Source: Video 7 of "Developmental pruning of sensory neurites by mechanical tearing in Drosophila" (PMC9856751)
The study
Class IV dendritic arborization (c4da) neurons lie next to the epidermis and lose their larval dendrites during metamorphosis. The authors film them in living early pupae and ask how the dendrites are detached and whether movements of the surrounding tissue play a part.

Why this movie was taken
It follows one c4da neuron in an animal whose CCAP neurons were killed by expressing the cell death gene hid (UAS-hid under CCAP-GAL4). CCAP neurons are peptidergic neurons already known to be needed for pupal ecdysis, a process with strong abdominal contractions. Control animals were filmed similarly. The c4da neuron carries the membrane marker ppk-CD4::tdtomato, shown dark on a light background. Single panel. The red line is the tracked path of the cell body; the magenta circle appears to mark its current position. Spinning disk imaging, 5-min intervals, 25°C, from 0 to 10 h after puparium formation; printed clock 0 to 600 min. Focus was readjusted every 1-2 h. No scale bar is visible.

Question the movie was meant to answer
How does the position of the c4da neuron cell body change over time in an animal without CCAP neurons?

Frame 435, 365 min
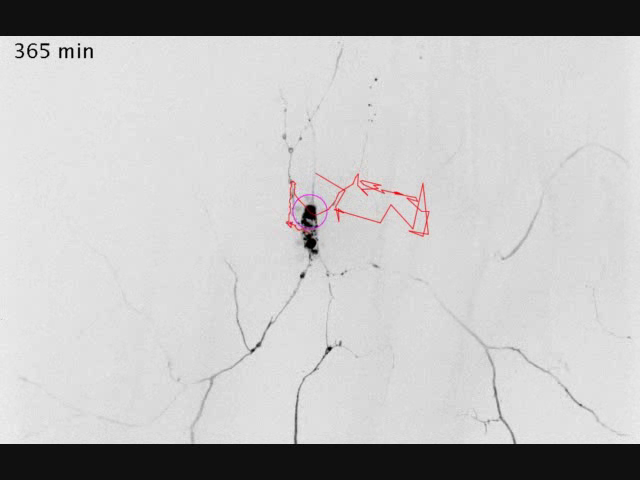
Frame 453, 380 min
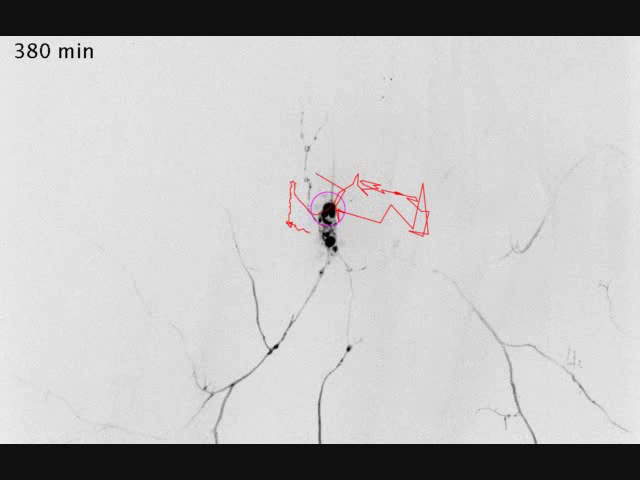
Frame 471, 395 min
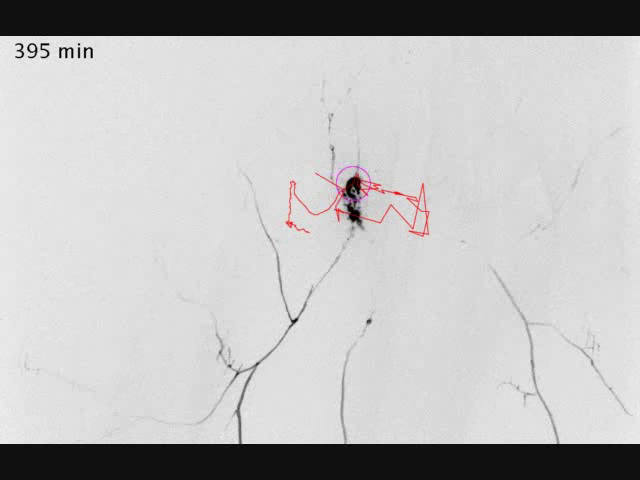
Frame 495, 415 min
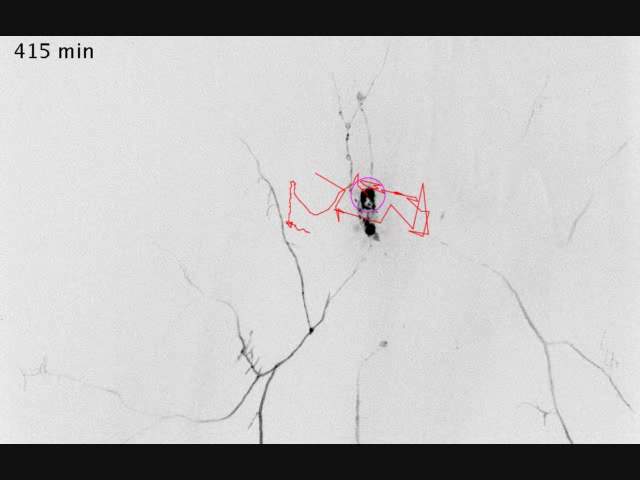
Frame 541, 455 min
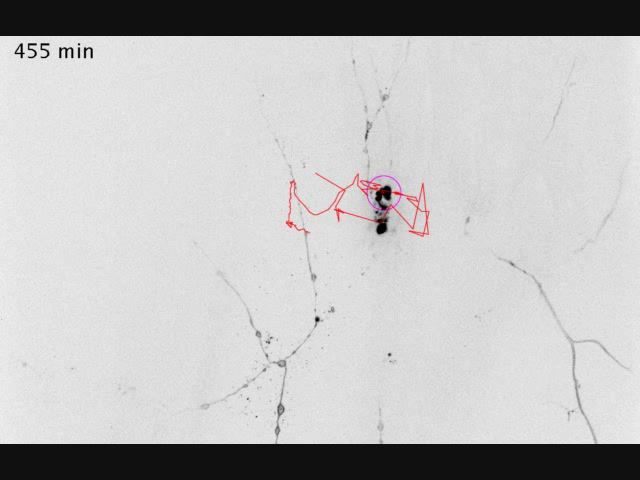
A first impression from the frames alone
Slow sideways loading over about three hours is followed by a fast, almost complete return. The soma hardly moves sideways until about 355 min, then is carried out in steps until about 545 min. Nearly all of this is recovered by about 580 min, with dendrites and debris following. Such slow outward motion and quick return to nearly the original position looks more like a displaced, elastically held body wall being released than random drift. The onset near 6 h APF is about when the prepupal epidermis is known to detach from the puparial cuticle and an abdominal gas bubble is developing, so detachment or bubble movement are candidate causes that do not need CCAP neurons. That link is my guess, and a roll of the whole pupa could look the same.

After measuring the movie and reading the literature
Fly body slides inside its hardening case
In the one filmed fly pupa lacking a set of moulting-signal neurons, the abdomen wall slid jerkily sideways in the image for three hours past a stationary background that is probably its hard case, then jumped most but not all of the way back as rapid movements began; what drove either part was not tested.

This is one movie of one CCAP-ablated animal, and nothing in it images muscle, gas or the case directly. The movement is seen; its cause is not.

The class IV neuron sits almost still sideways for nearly six hours. From about 355 min it is carried sideways by about 138 pixels, peaking at 545 min, in uneven steps with reversals of about 20 pixels. It then comes back about 98 pixels in 25 min. The first reader's description holds with one correction: recovery is about 70% at 570-580 min and 84% at 600 min, after a bounce.

It is not the cell alone that moves. Dendrites and debris, measured without the soma, follow the same path (r = 0.995). Nor does it look like rolling or stage drift. Faint background texture stays in place in 7 of 7 adjacent time windows between 310 and 600 min, while the soma moves by up to 76 pixels between windows; an imposed 60-pixel shift was recovered correctly. Comparisons across longer gaps are weak, and in the right-hand region one peaks at -60 pixels, because the texture itself changes or fades. Some stripes may belong to the camera, though the control movie shows a different fixed pattern. I take the background to be the puparium, by inference. If horizontal is anterior-posterior, as Fig. S3 suggests, the body wall slid lengthwise in its case.

I do not favour passive elastic release. The return is jerky, includes a vertical jump, and at 595 min the soma is printed several times in one projection, so it moved within a single stack. Contraction or gas displacement fits better: Drosophila pre-ecdysis comprises both, and persists when a CCAP subset is killed; in blow flies gas pushes the pupa forward and back. Against this, the fast phase lasts about 55 min, against about 26 min reported, and one control reverses already near 5 h. The slow phase remains unexplained.

Repeats are mixed. Two of four other long movies show an excursion and reversal, both passing their start; the E74 mutant goes one way only, and another movie moves mostly dorsoventrally.

Fig. 4C prints the late part of what appears to be this trace; Fig. 4D plots step size only, hiding net displacement. Figs. 6 and S4 concern pruning and head eversion. The nearest known result is prolonged pre-ecdysis after CAMB killing. What is left is a description of direction and partial return in one animal. Brightfield of the bubble with marks on the case, in several animals, would settle the cause.

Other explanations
Passive elastic recoil of a loaded body wall (the reader's idea), about 20%. For: fast return toward the start. Against: 68-71% recovery at 570-580 min, irregular steps, vertical jump, within-stack motion, and passing of the start in V3 and V5. Not directly testable: no force or tension readout.
Whole-pupa roll or stage drift, about 7%. Against: background fixed in 7 of 7 adjacent windows; roll about the long axis should move the image along the inferred dorsoventral axis, not sideways. For: the background is not proven to be the case, long-gap matches are weak, and part of the pattern could be camera-fixed.
Manual refocusing every 1-2 h, under 3%: would shift the background too and is not continuous.
Tracking or projection artefact, under 2%: two trackers and soma-free landmarks agree in x.
Movement of the cell alone, under 2%: debris moves with it.
Detachment of the epidermis or bubble growth as cause of the 6 h onset: plausible, untested.

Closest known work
Nearest: PMC4581697 (opened): Drosophila pre-ecdysis with bubble translocation and rolling contractions; CAMB-killed animals show prolonged, weakening pre-ecdysis, no ecdysis. Same: movement without a CCAP subset. Differs: behaviour scored, no tissue displacement over hours.
PMC5319339 (opened): blow fly pupa pushed forward and then back in its puparium by moving gas. Same: shuttling in the case. Differs: species, timing, no ablation.
PMC8331185 (opened): random muscle twitches start about 3 h before P1; CCAP suppression truncates the swing; bubble expelled in P1. Differs: no hours-long displacement.
PMC9856751 (source, opened): this trace and slow movements after 5 h.
Left as new: only the directional description (138 px out, about 70% back by 570-580 min, 84% by 600) and the stationary background, in 1 animal.

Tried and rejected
V6 circle tracking failed (locked on static pixels), replaced by a blob tracker with occasional jumps. V5 blob track fails after about 545 min. First background script crashed. First background test was inconclusive across onset: 310-350 vs 455-500 min peaked at -80 px (0.28; zero 0.25; 0.10 at the soma's shift), and two comparisons with 565-600 min peaked at +152 px (0.24). A check repeated it in adjacent windows with a positive control; those seven pairs agree on zero, but long-gap pairs remain weak. V6 background test weak (0.25-0.40). Micrometres rejected: Fig. 4 bar length not found. Four searches on prepupal sliding, contractions or bubble timing gave no direct Drosophila report; only openly licensed papers are covered.

